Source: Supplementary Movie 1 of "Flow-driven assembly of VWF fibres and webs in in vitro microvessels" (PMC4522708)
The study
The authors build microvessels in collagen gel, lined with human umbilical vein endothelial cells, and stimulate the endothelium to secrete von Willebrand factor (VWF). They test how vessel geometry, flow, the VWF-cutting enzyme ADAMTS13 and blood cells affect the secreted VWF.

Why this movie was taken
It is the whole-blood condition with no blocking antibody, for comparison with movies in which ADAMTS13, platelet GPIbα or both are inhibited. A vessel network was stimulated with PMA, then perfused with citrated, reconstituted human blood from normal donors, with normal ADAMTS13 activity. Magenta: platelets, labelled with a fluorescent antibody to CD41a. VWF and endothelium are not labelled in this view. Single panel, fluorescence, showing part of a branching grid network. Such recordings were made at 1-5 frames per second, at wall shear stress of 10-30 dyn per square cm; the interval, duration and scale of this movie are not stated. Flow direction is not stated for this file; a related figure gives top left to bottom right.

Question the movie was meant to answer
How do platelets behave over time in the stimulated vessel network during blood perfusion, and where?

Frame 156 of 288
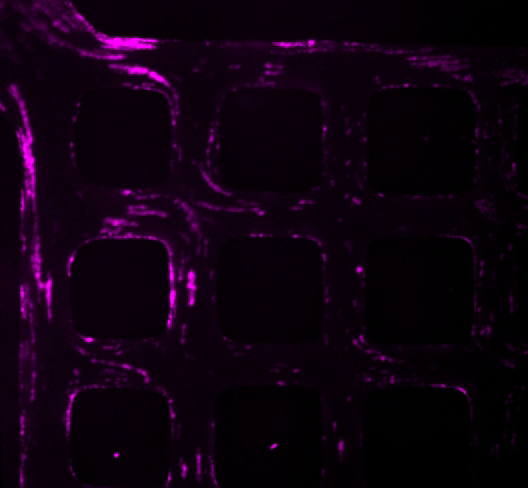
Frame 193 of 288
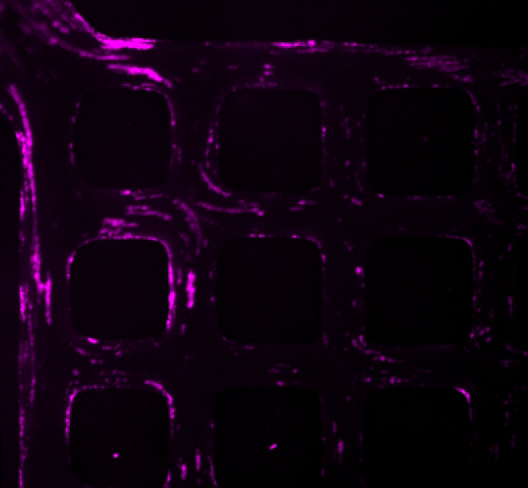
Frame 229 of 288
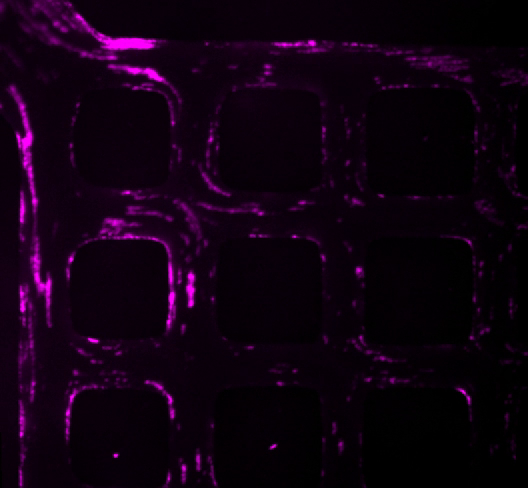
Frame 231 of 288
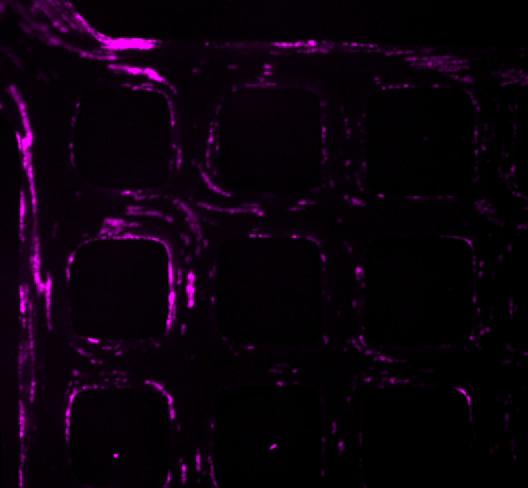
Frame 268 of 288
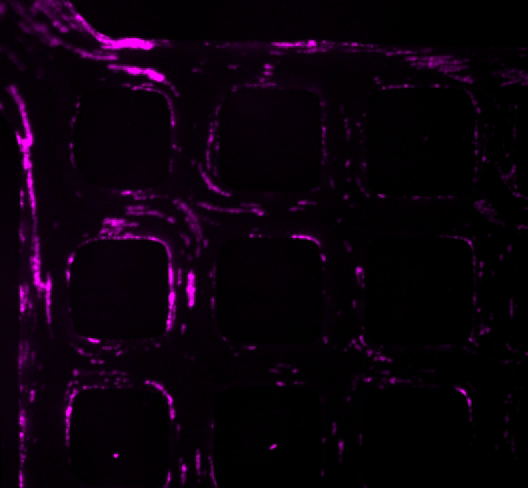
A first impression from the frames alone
A platelet knot forms at the upstream junction before the neighbouring row is lost. Seen: around frames 205-221 the frayed platelet material just below the junction condenses into a compact knot at the upstream meeting point. The row beside the main strand disappears only near frame 229. The knot then holds to frame 287. Known: drag should carry loose material downstream, and platelets can contract actively. Inference: shortening toward the upstream anchor needs a retracting force. Candidates are elastic VWF recoil after the outer feeder lost its platelets, lateral zippering of strands, or platelet contraction. The order of events rules out recoil caused by the row's loss. Platelet filling at a node could mimic contraction.

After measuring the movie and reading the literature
Platelet knot fills in place, not retracting
Where two platelet-coated strands meet just inside the vessel network, a bright knot builds up over about 24 seconds because platelets gather there, while most trackable clumps around it stay put or creep downstream rather than being pulled upstream.

Tests first. The claim of retraction needs beads that move upstream, and signal below the knot that falls as the knot's rises. The first came out against retraction. The second is mixed: no net loss over the whole build-up, but some loss in its later part. Inhibitors, labelled VWF and unclipped data are not available, so the cause itself is untested. This is one knot in one movie.

Blood enters at top left. On the outer wall two platelet-coated strands meet and run on as one. A compact bright mass forms at this meeting point and stays to the end. Build-up begins near frame 185: band signal 28.3, then 35.8 by frame 199, a pause, and 40.6 at frame 223. Only 181 of 288 frames are unique. The movie's global dimming falls at unique image 144, and the control trace in Fig. 6e steps down near 144 s, so I infer one second per unique image and a build-up of about 24 s.

Of the jump-free bead tracks, 8 of 10 move downstream and none upstream during the first rise; during the second, 7 of 12 move downstream and 2 upstream, by under 1 px and far below the knot. The same tracker reads a synthetic 10% contraction correctly at 15 of 15 peaks. Over frames 185-223 the node gains 9.8 units while the 44 px below lose under 1. Against this, in frames 209-223 the node gains 3.5 while that stretch loses 4.8; a clump seen leaving downstream accounts for at least part. Tracks that jumped, and motion inside the clipped node, cannot be read.

The order of events is less clean than stated. The neighbouring row lets go at frames 225-228, and the knot takes its sharp outline in those same steps at constant signal. A small tightening then cannot be excluded, though 0 of 5 usable tracks move up.

With ADAMTS13 blocked, the same feeder fills to a solid mass with 38 shifts down and 0 up. In the two movies with GPIb-alpha blocked no comparable knot forms. Movie 5's shifts are mixed and do not test the point. With isolated platelets, Supplementary Fig. 3A shows a large mass on the same outer wall.

The paper reports strands merging at the grid entrance and platelet thrombi forming and being removed, and Fig. 6d appears to show this vessel. It does not discuss this knot. What is seen is an ordinary instance of that process, read by the first reader as retraction.

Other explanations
1. Platelet contraction pulling material upstream (about 4%). For: contraction of aggregates under flow without thrombin or fibrin is described (Ono et al. as cited in PMC7596481), so citrate does not exclude it; some loss below at frames 209-223. Against: a 10% shortening would move the beads 2-7 px up and would have been measured; it is absent. A contraction confined to the clipped node, under about 1 px, is not excluded.
2. Elastic recoil or lateral closing as the row lets go, frames 225-228 (about 6%, for the last sharpening only). For: more clipped pixels at constant signal in the same steps. Against: a clump passes down the main strand then, the emptied notch changes the outline, and 0 of 5 jump-free tracks move up (few tracks). The reader's argument that order rules out recoil holds only for the slow brightening.
3. Focus, drift or display change (about 3%). Against: drift 0.15 px or less; the intensity step at frame 231 comes after the knot.

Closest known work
PMC4522708 (opened, source) is nearest: same vessel and condition, platelet thrombi on VWF strands, strongest near the inlet, and strands merging on the outer wall. Left over: only the time course of one knot, which is not a new finding. PMC7596481 (opened, passages): occlusive clots at >3,000 s^-1 in a stenosis and their shrinkage; cites Ono et al. (not opened) on contraction under flow; differs in device, scale and in showing real shrinkage. PMC12687593 (abstract only): simulated reversible VWF-platelet aggregates. PMC6499828 (abstract only): clot mechanics under shear. Five searches showed no title or opening reporting upstream retraction of a platelet-VWF strand; the search covers only open titles and abstracts.

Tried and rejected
Centroid and spread of y 128-172: centroid 147-148, spread about 11.5, no clear shortening. Lateral width of node 4.3-4.5 px, no narrowing. Upward window matches in the knot region (-6 px at y 212, frame 229; -4 px at y 152, frame 226; -2 at y 152 and y 164) are ascribed to clumps passing a repeating bead pattern; this is judgement, not proof. Drop at frame 231 as platelet loss: rejected, background inside the pillar falls too (32.1 -> 25.6). Integrated gain is a lower bound because of clipping. Could not be run: blebbistatin or integrin block, labelled VWF, unclipped raw data.

